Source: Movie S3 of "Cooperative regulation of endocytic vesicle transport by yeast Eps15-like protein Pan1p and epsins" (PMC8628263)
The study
The authors remove the actin-binding parts of endocytic coat proteins (Pan1p, Sla2p and the epsins Ent1p/Ent2p), singly and in combination, and film endocytic sites and actin in living yeast cells.

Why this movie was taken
It compares endocytic sites and actin in three strains. Top row: wild type. Middle row: pan1ΔABD sla2ΔTHATCH (actin-binding domains of Pan1p and Sla2p deleted). Bottom row: pan1ΔABD ent1ΔACB ent2Δ (actin-binding domains of Pan1p and Ent1p deleted, ENT2 gene deleted). The Δ signs are missing from the printed labels. Columns: left, merge; middle, Pan1-mCherry (red in merge), a coat protein marking endocytic sites; right, Abp140-3GFP (green in merge), which labels actin cables and can also label actin patches. Arrowheads mark an endocytic vesicle to follow; the caption calls it Abp1-mCherry, but the panels say Pan1-mCherry. Widefield fluorescence, single focal plane, 1.5 s between frames; printed clock 0.0 to 81.0 s. No scale bar.

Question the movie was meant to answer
How do Pan1-labelled patches behave over time relative to Abp140-labelled actin in each strain?

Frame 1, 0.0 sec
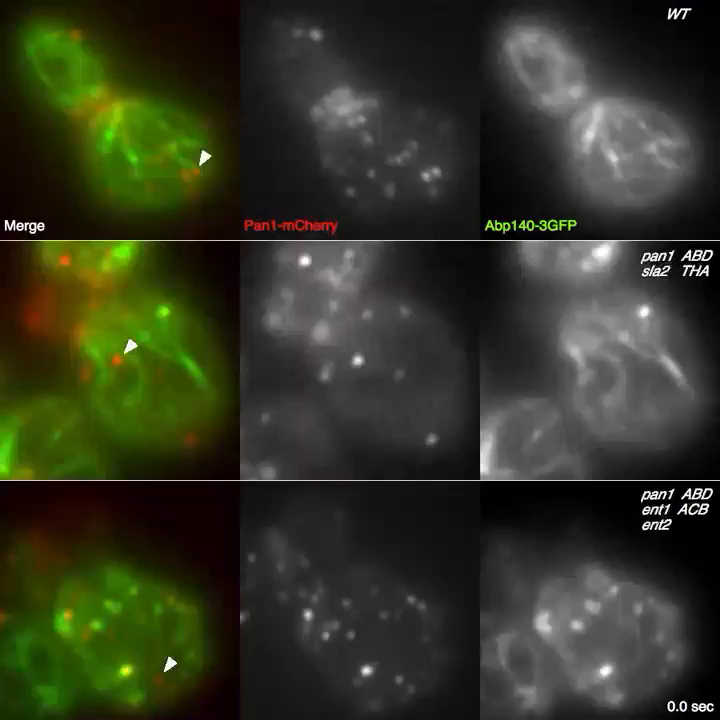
In budding yeast, Pan1 assembles with Sla2 and the epsins into a coat at sites on the plasma membrane. In earlier work, the Arp2/3 complex then builds a branched actin patch there. Sla2 and the epsins hold membrane and coat to that actin, so its growth pulls the membrane inward until a vesicle pinches off. Separate formin-built cables run through the cell and have been proposed to guide patches and new vesicles inward. Removing the coat's actin-binding domains tests whether these links let actin move the site, and whether sites can still engage cables.

In wild type, many small Pan1 patches sit over the mother cell and crowd near the bud neck, while Abp140 mostly marks long cables; the arrowed patch lies close to a cable's end. The pan1ΔABD sla2ΔTHATCH cell keeps cables, but one compact Abp140 focus outshines them and has only weak Pan1, whereas the arrowed, Pan1-rich site has little Abp140. In pan1ΔABD ent1ΔACB ent2Δ, Abp140 gathers in several bright foci, one coinciding with strong Pan1, and clear cables are scarce in this plane. These foci are probably actin accumulated at stalled sites, but only the following frames can show whether they persist or move.

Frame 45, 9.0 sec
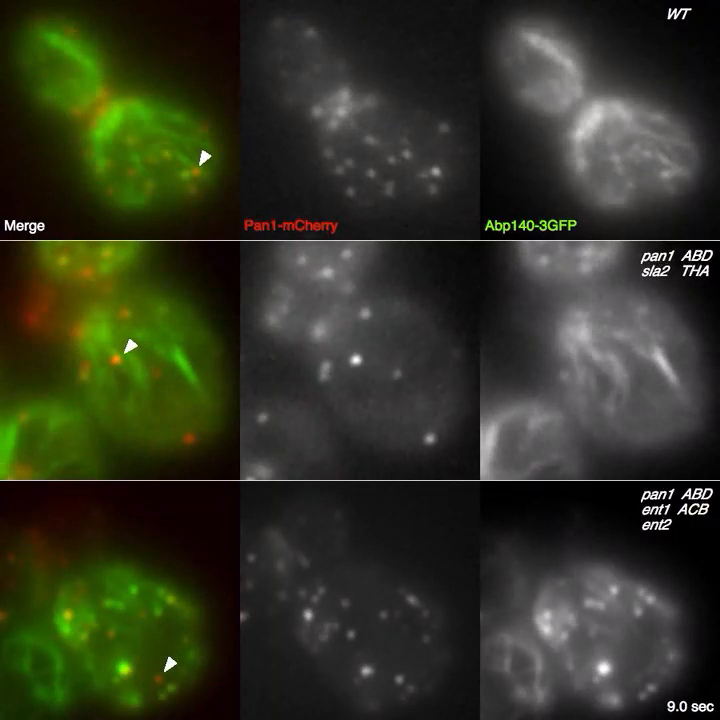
Actin at endocytic sites turns over within seconds in both mutants, so the first note's suggestion that all the bright foci mark stalled sites is too broad. In pan1ΔABD sla2ΔTHATCH, the compact Abp140 focus stays bright for about 4.5 s, then fades almost completely by 9 s, after its weak Pan1 is lost within the first 1.5 s. That fits an actin patch disassembling after its coat had gone, though drift out of the focal plane is possible. The arrowed Pan1 site stays bright and nearly fixed, with only slight Abp140 overlap that a nearby cable could explain.

In pan1ΔABD ent1ΔACB ent2Δ, the brightest focus keeps both its Abp140 and a fixed, somewhat dimmer Pan1 patch, and by 9 s the actin begins to lean to one side of the coat. Another focus fades as new ones appear near the cell edge; the arrowed site barely moves.

In wild type, cables rearrange within seconds, and the arrowed Pan1 patch remains near cable ends without clear inward movement yet.

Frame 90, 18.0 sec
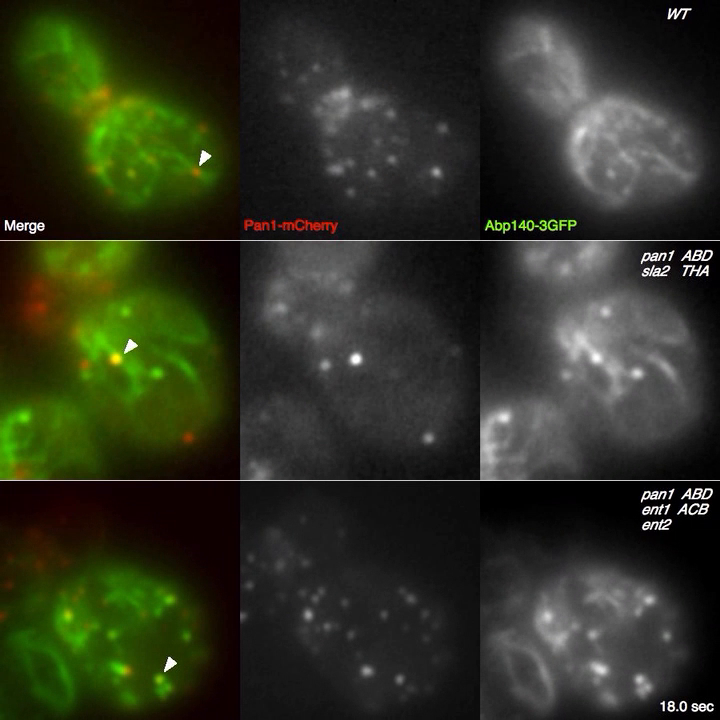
Actin now assembles on coats that were already waiting in both mutants, so losing these actin-binding domains does not stop patch nucleation. In pan1ΔABD sla2ΔTHATCH, two Pan1 sites gain compact Abp140 foci in place and then lose Pan1 while the actin remains, the usual coat-before-actin disassembly order. The arrowed site follows later: Abp140 rises sharply between about 16.5 and 18 s, with Pan1 still strong and no visible sideways shift. Movement along the optical axis would be missed, so failed internalization is not yet shown.

In pan1ΔABD ent1ΔACB ent2Δ, the arrowed site also gains Abp140, within a cluster of foci. The brightest focus draws its Abp140 out into a short streak to one side of a Pan1 patch that stays put, so the actin's centre now lies clearly off the coat. This is probably an actin tail, filaments that assemble at the coat and move away without pulling it in, as described at non-motile sites in sla2Δ cells (PMC4775215). A separate neighbouring patch remains possible.

In wild type, several Pan1 patches disappear and one gains an Abp140 spot, while the arrowed patch stays near a cable's end.

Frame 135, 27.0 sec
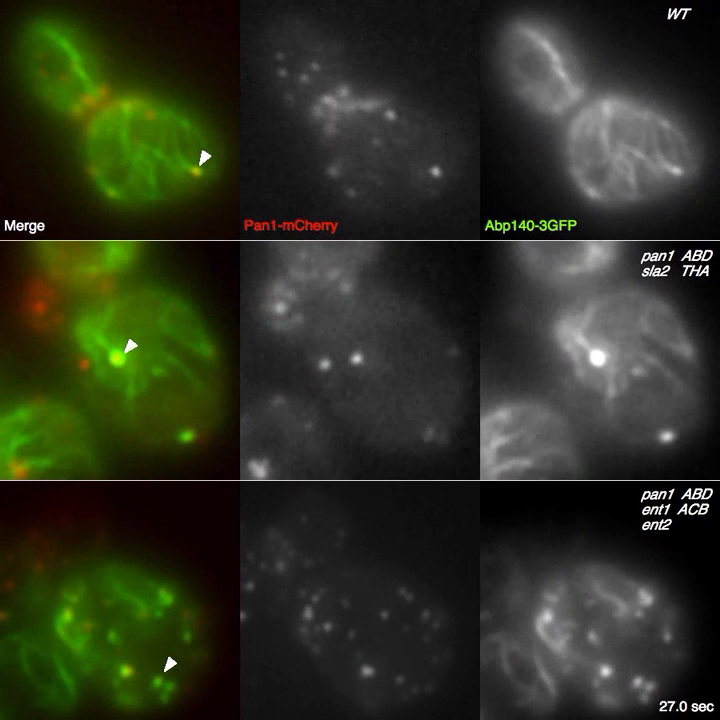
The arrowed coat in pan1ΔABD sla2ΔTHATCH begins to disassemble only once its actin is fully built: Abp140 grows into the cell's brightest focus by about 24 s, and Pan1, strong until about 25.5 s, dims by 27 s. The site barely shifts sideways, so the assembling actin is probably not pulling its membrane inward effectively, although motion along the optical axis remains possible. A site at the cell edge repeats the order, gaining Abp140 from about 22.5 s and then losing most of its Pan1, while an older actin focus fades, so disassembly also still works.

In pan1ΔABD ent1ΔACB ent2Δ, the arrowed site loses Pan1 amid lingering actin. The streak beside the persistent Pan1 patch lengthens to about 1.7 times the compact focus by 21 s, then withdraws, so that by 25.5–27 s Abp140 again sits compactly on the unmoved coat. That fits an actin tail that grew and disassembled without drawing the coat inward.

In wild type, the arrowed patch finally gains an Abp140 spot at the cable's end by 27 s, with Pan1 still bright and no inward movement yet. Patch actin or a changing cable tip could explain it.

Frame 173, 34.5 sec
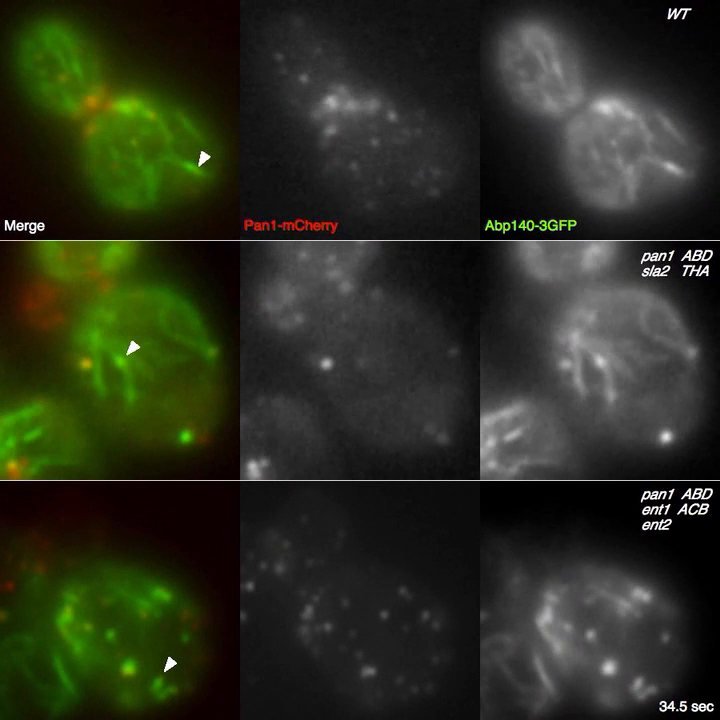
The wild-type arrowed site now completes its coat phase, and its actin parts from the coat. Pan1 stays nearly stationary until 31.5 s, halves by 33 s and is gone by 34.5 s, while the Abp140 spot shifts off the coat's position, inward along the adjoining cable, by about 6% of the mother's width (roughly 0.3 µm if the cell is 5 µm across). This fits a vesicle uncoating as it meets the cable; in earlier work, wild-type Pan1 vesicles moved about 0.4 µm on cables after internalization (PMC4775215). A brightening stretch of cable could look the same.

In pan1ΔABD sla2ΔTHATCH, the arrowed actin focus stays bright until about 31.5 s, then collapses within 3 s to a small spot touching a cable, only slightly displaced. Its Pan1 falls to half by about 28.5 s and is almost gone by 34.5 s. Disassembly therefore follows a nearly immobile phase, and the remnant may be meeting a cable. The neighbouring coat, long actin-poor, gains Abp140 from about 31.5 s.

In pan1ΔABD ent1ΔACB ent2Δ, the persistent Pan1 patch keeps a compact Abp140 focus in place, while the arrowed cluster's actin weakens and spreads into short streaks.

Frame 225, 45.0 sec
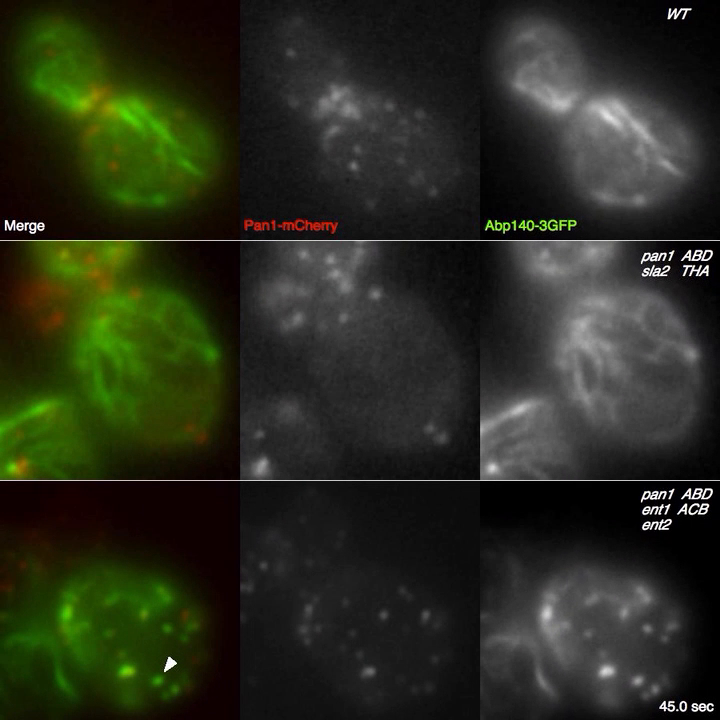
Actin patches continue to turn over in both mutants without clear sideways inward movement. In pan1ΔABD sla2ΔTHATCH, the neighbouring coat holds its place with Abp140 through about 37.5 s, then dims and is gone by about 42 s. The arrowed site's remnant stays on its cable until about 37.5 s before merging into the cable signal, with no visible transport. The lower-edge actin focus fades away by about 42 s, though adjacent Pan1 patches persist without it and are probably separate, earlier-stage sites. A focus at another cable's end keeps its Abp140 as its faint Pan1 fades.

In pan1ΔABD ent1ΔACB ent2Δ, the arrowed cluster thins as one of its foci disappears, leaving an elongated, Pan1-poor focus at the arrow that holds its actin long after most of its coat has gone. The persistent Pan1 patch stays actin-rich in place, while a waiting coat in the cell interior gains Abp140 by 45 s.

In wild type, the arrowed streak dims and cables bundle toward the neck. The actin spot that left its coat blends into the cable after about 36 s, so no longer journey can be followed.

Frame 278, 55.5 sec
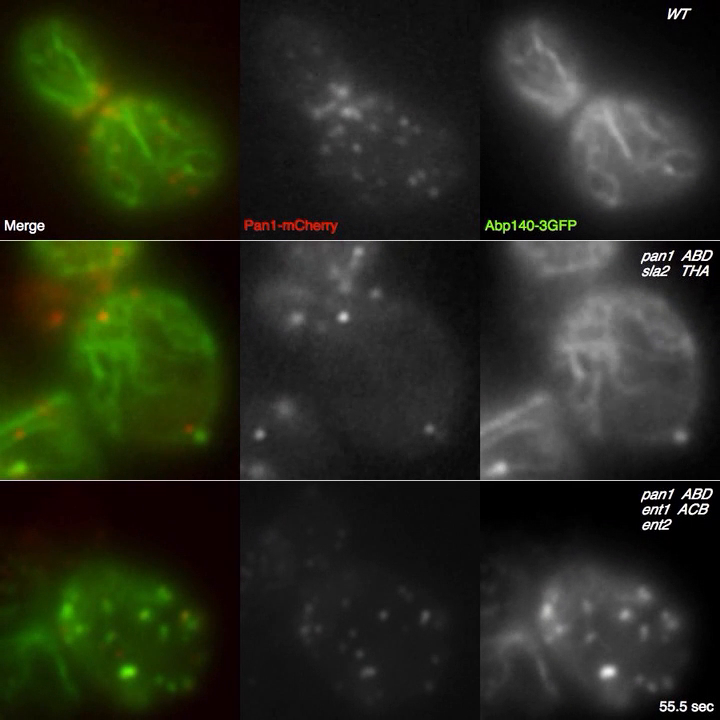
Coat loss while actin persists or grows now recurs across the mutants, in place. In pan1ΔABD sla2ΔTHATCH, the outer of the two coats at the lower cell edge gains a compact Abp140 focus from about 51 s and has lost its Pan1 by 55.5 s, while its inner neighbour keeps its coat and stays actin-poor. This supports the earlier reading that these were separate, younger sites, each on its own timetable. The older focus at the cable end fades, so its actin is probably disassembling.

In pan1ΔABD ent1ΔACB ent2Δ, the long-persistent patch brightens further in Abp140 as Pan1 dims, still without moving sideways, so actin growth there has yet to displace the site visibly. The interior coat keeps building actin, while the arrowed cluster dims to faint remnants close to where it formed.

In wild type, the thick cable bundle resolves into a thin cable with loops in the mother, and more Pan1 patches appear away from the neck, but no vesicle can be traced inward.

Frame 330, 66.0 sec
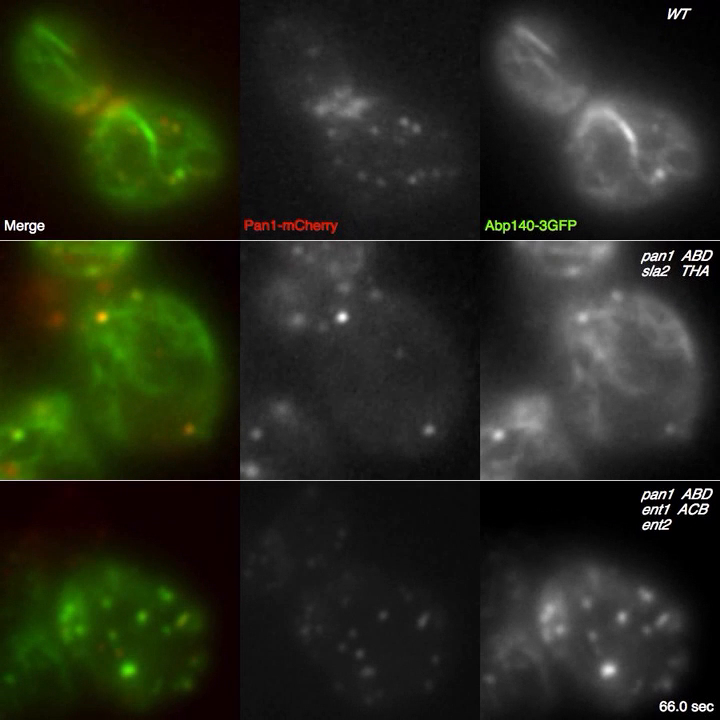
Waiting coats in pan1ΔABD sla2ΔTHATCH keep recruiting actin one by one, each where it already sits. At the lower cell edge, the outer site's Abp140 fades after its coat has gone, and only then does the inner neighbour, still rich in Pan1, gain a faint Abp140 signal by 66 s. The bright coat on the upper side of the cell gains Pan1 and then a compact Abp140 focus at about 63–66 s, without visible displacement. Long waiting thus appears to end in actin assembly, though not necessarily in internalization.

In pan1ΔABD ent1ΔACB ent2Δ, the long-persistent focus stops brightening but keeps faint Pan1, so its coat has not fully disassembled. The interior coat holds both markers in place, and a pair near the cell edge gains Abp140.

In wild type, one of two adjacent Pan1 patches in the mother gains a bright Abp140 spot by 64.5 s and has lost most of its Pan1 by 66 s, so a normal coat can pass from actin gain to uncoating within about 3 s, while its neighbour still waits. Another Abp140 spot, at the mother's edge and without clear Pan1, fades by 66 s as a curved cable thickens from the neck.

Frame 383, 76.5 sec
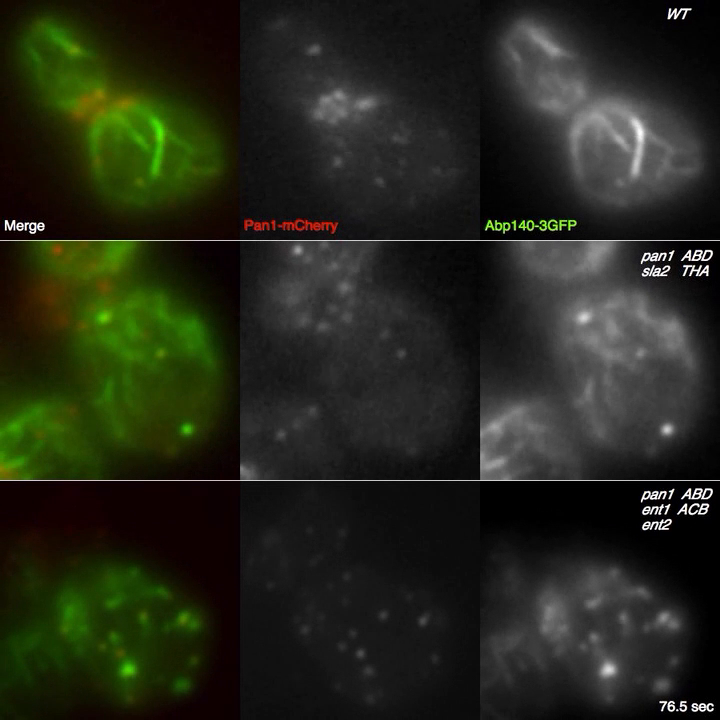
Two more waiting coats in pan1ΔABD sla2ΔTHATCH now complete the coat-to-actin sequence. At the lower cell edge, the inner site builds a bright Abp140 focus by about 70.5–72 s as its Pan1 falls away. The upper site follows, with Abp140 strengthening by 73.5–76.5 s as Pan1 drops to a faint trace. Both foci stay almost in place, so actin growth and uncoating proceed without obvious inward pulling, probably because force is poorly coupled to the membrane.

In pan1ΔABD ent1ΔACB ent2Δ, the interior coat keeps Pan1 while its Abp140 weakens by 76.5 s. Actin there may have disassembled without releasing the coat, though a slight focus change could contribute. The long-persistent focus still carries both markers.

In wild type, the newly uncoated Abp140 spot shifts slightly toward a cable fork between 66 and 69 s, while the neighbouring Pan1 patch stays still, and it fades by about 72 s. That neighbour then loses its own Pan1 by about 70.5 s, leaving faint Abp140 for a few seconds. Both fit uncoating followed by actin loss, but are too brief to establish cable transport.

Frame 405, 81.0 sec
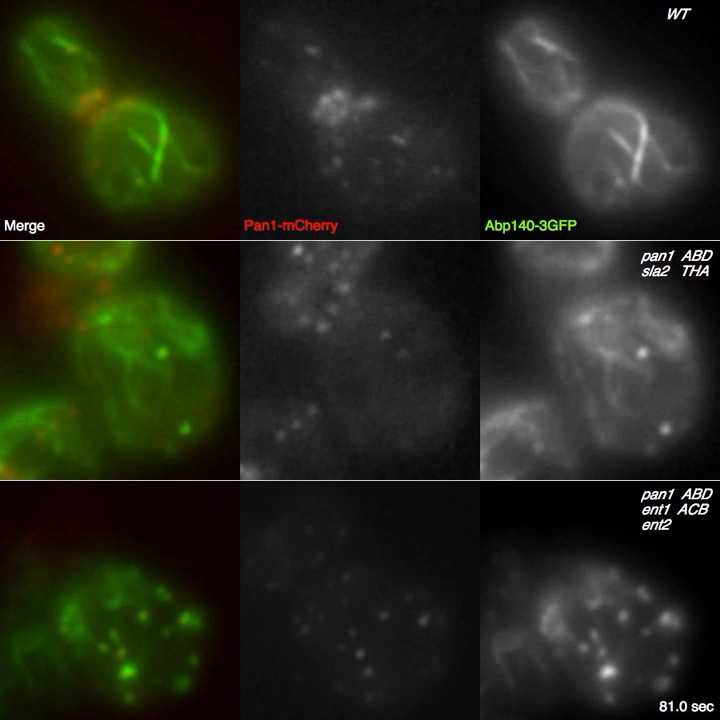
Endocytic sites keep passing from coat to actin without obvious inward travel. In pan1ΔABD sla2ΔTHATCH, an interior coat strengthens its Abp140 focus in place from about 75 s and has lost about half of its Pan1 by 81 s. The two older foci, at the upper side and lower edge, dim as their actin probably disassembles, while a neighbouring Pan1 patch still waits with little actin. Uncoating and actin turnover therefore survive; what probably suffers is coupling of actin force to the membrane.

In pan1ΔABD ent1ΔACB ent2Δ, the interior coat regains compact Abp140 while keeping Pan1, so the weakening I noted was not final actin loss; fluctuating assembly or a focus change could explain it. The long-persistent focus stays actin-rich and fixed.

In wild type, a Pan1 patch beside the thick cable's end disappears by 81 s, leaving an Abp140 spot. This fits uncoating close to a cable, but the movie ends without showing transport along it. Cables meanwhile rearrange into a fork.

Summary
In budding yeast, endocytic coats assemble on the plasma membrane, then recruit Arp2/3-built actin whose force must reach the membrane through coat proteins. All three strains form Pan1 coats and gain Abp140 on some of them. In wild type, the arrowed coat waits near a cable end, gains an Abp140 spot by 27 s and loses Pan1 between 31.5 and 34.5 s, as the spot shifts off the coat's position along the cable by about 6% of the mother's width.

In pan1ΔABD sla2ΔTHATCH, the arrowed coat waits, gains Abp140 at about 16.5–18 s, loses half its Pan1 by about 28.5 s and nearly all by 34.5 s, and leaves an actin remnant that merges with a cable after 37.5 s. Other sites repeat coat-then-actin nearly in place, up to 81 s.

In pan1ΔABD ent1ΔACB ent2Δ, some coats turn over, including the arrowed one by about 27 s, but others hold Pan1 and actin in place to the end. One fixed coat grows an actin streak to one side at about 9–24 s, probably a tail. Actin nucleation therefore survives in both mutants; force coupling to the membrane is probably weakened.

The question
Partly answered. Pan1 generally precedes Abp140 and often leaves first in all strains. In wild type, coat loss follows the visible Abp140 gain within seconds (27–34.5 s, 64.5–66 s). In pan1ΔABD sla2ΔTHATCH, coats become actin foci with little displacement (18–42 s, 66–81 s). In pan1ΔABD ent1ΔACB ent2Δ, coats persist: about 9 of 18 initial patches could be followed for 40 s, against 1 of 11 in the wild-type mother away from the neck.

The wild-type shift is short, about 0.3 µm if the mother is 5 µm across, and a brightening cable could mimic it; sustained transport is not seen in any strain. Nor does the movie prove failed internalization: one focal plane misses axial movement, Abp140 labels both cables and patches, and one main cell per strain is compared.

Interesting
First, actin shifts a similar distance from the coat in wild type (33 s) and in pan1ΔABD ent1ΔACB ent2Δ (18 s), yet only the wild-type coat disappears with it. The mutant streak shortens back onto a coat that never moved, resembling the actin tails at non-motile sites in sla2Δ cells (PMC4775215). Actin may grow there without gripping the coat. Confidence is moderate, with one site each; test by bleaching the tail and imaging a cargo or membrane marker.

Second, one interior coat in pan1ΔABD ent1ΔACB ent2Δ loses much of its Abp140 by 76.5 s and regains some by 81 s while keeping Pan1. It may undergo repeated actin assembly without release. Confidence is low to moderate, given possible focus change; test with fast z-stacks.

Third, uncoating is not generally slow in pan1ΔABD sla2ΔTHATCH: the arrowed coat overlaps strong actin for about 12 s, but most other sites in the same cell do so for 1–8 s, like the 2–6 s at wild-type sites. The bright arrowed coat may simply be larger. Epsin loss together with Pan1's domain may matter more for releasing coats. Confidence is low; measure Pan1–Abp1 overlap at many sites per strain.

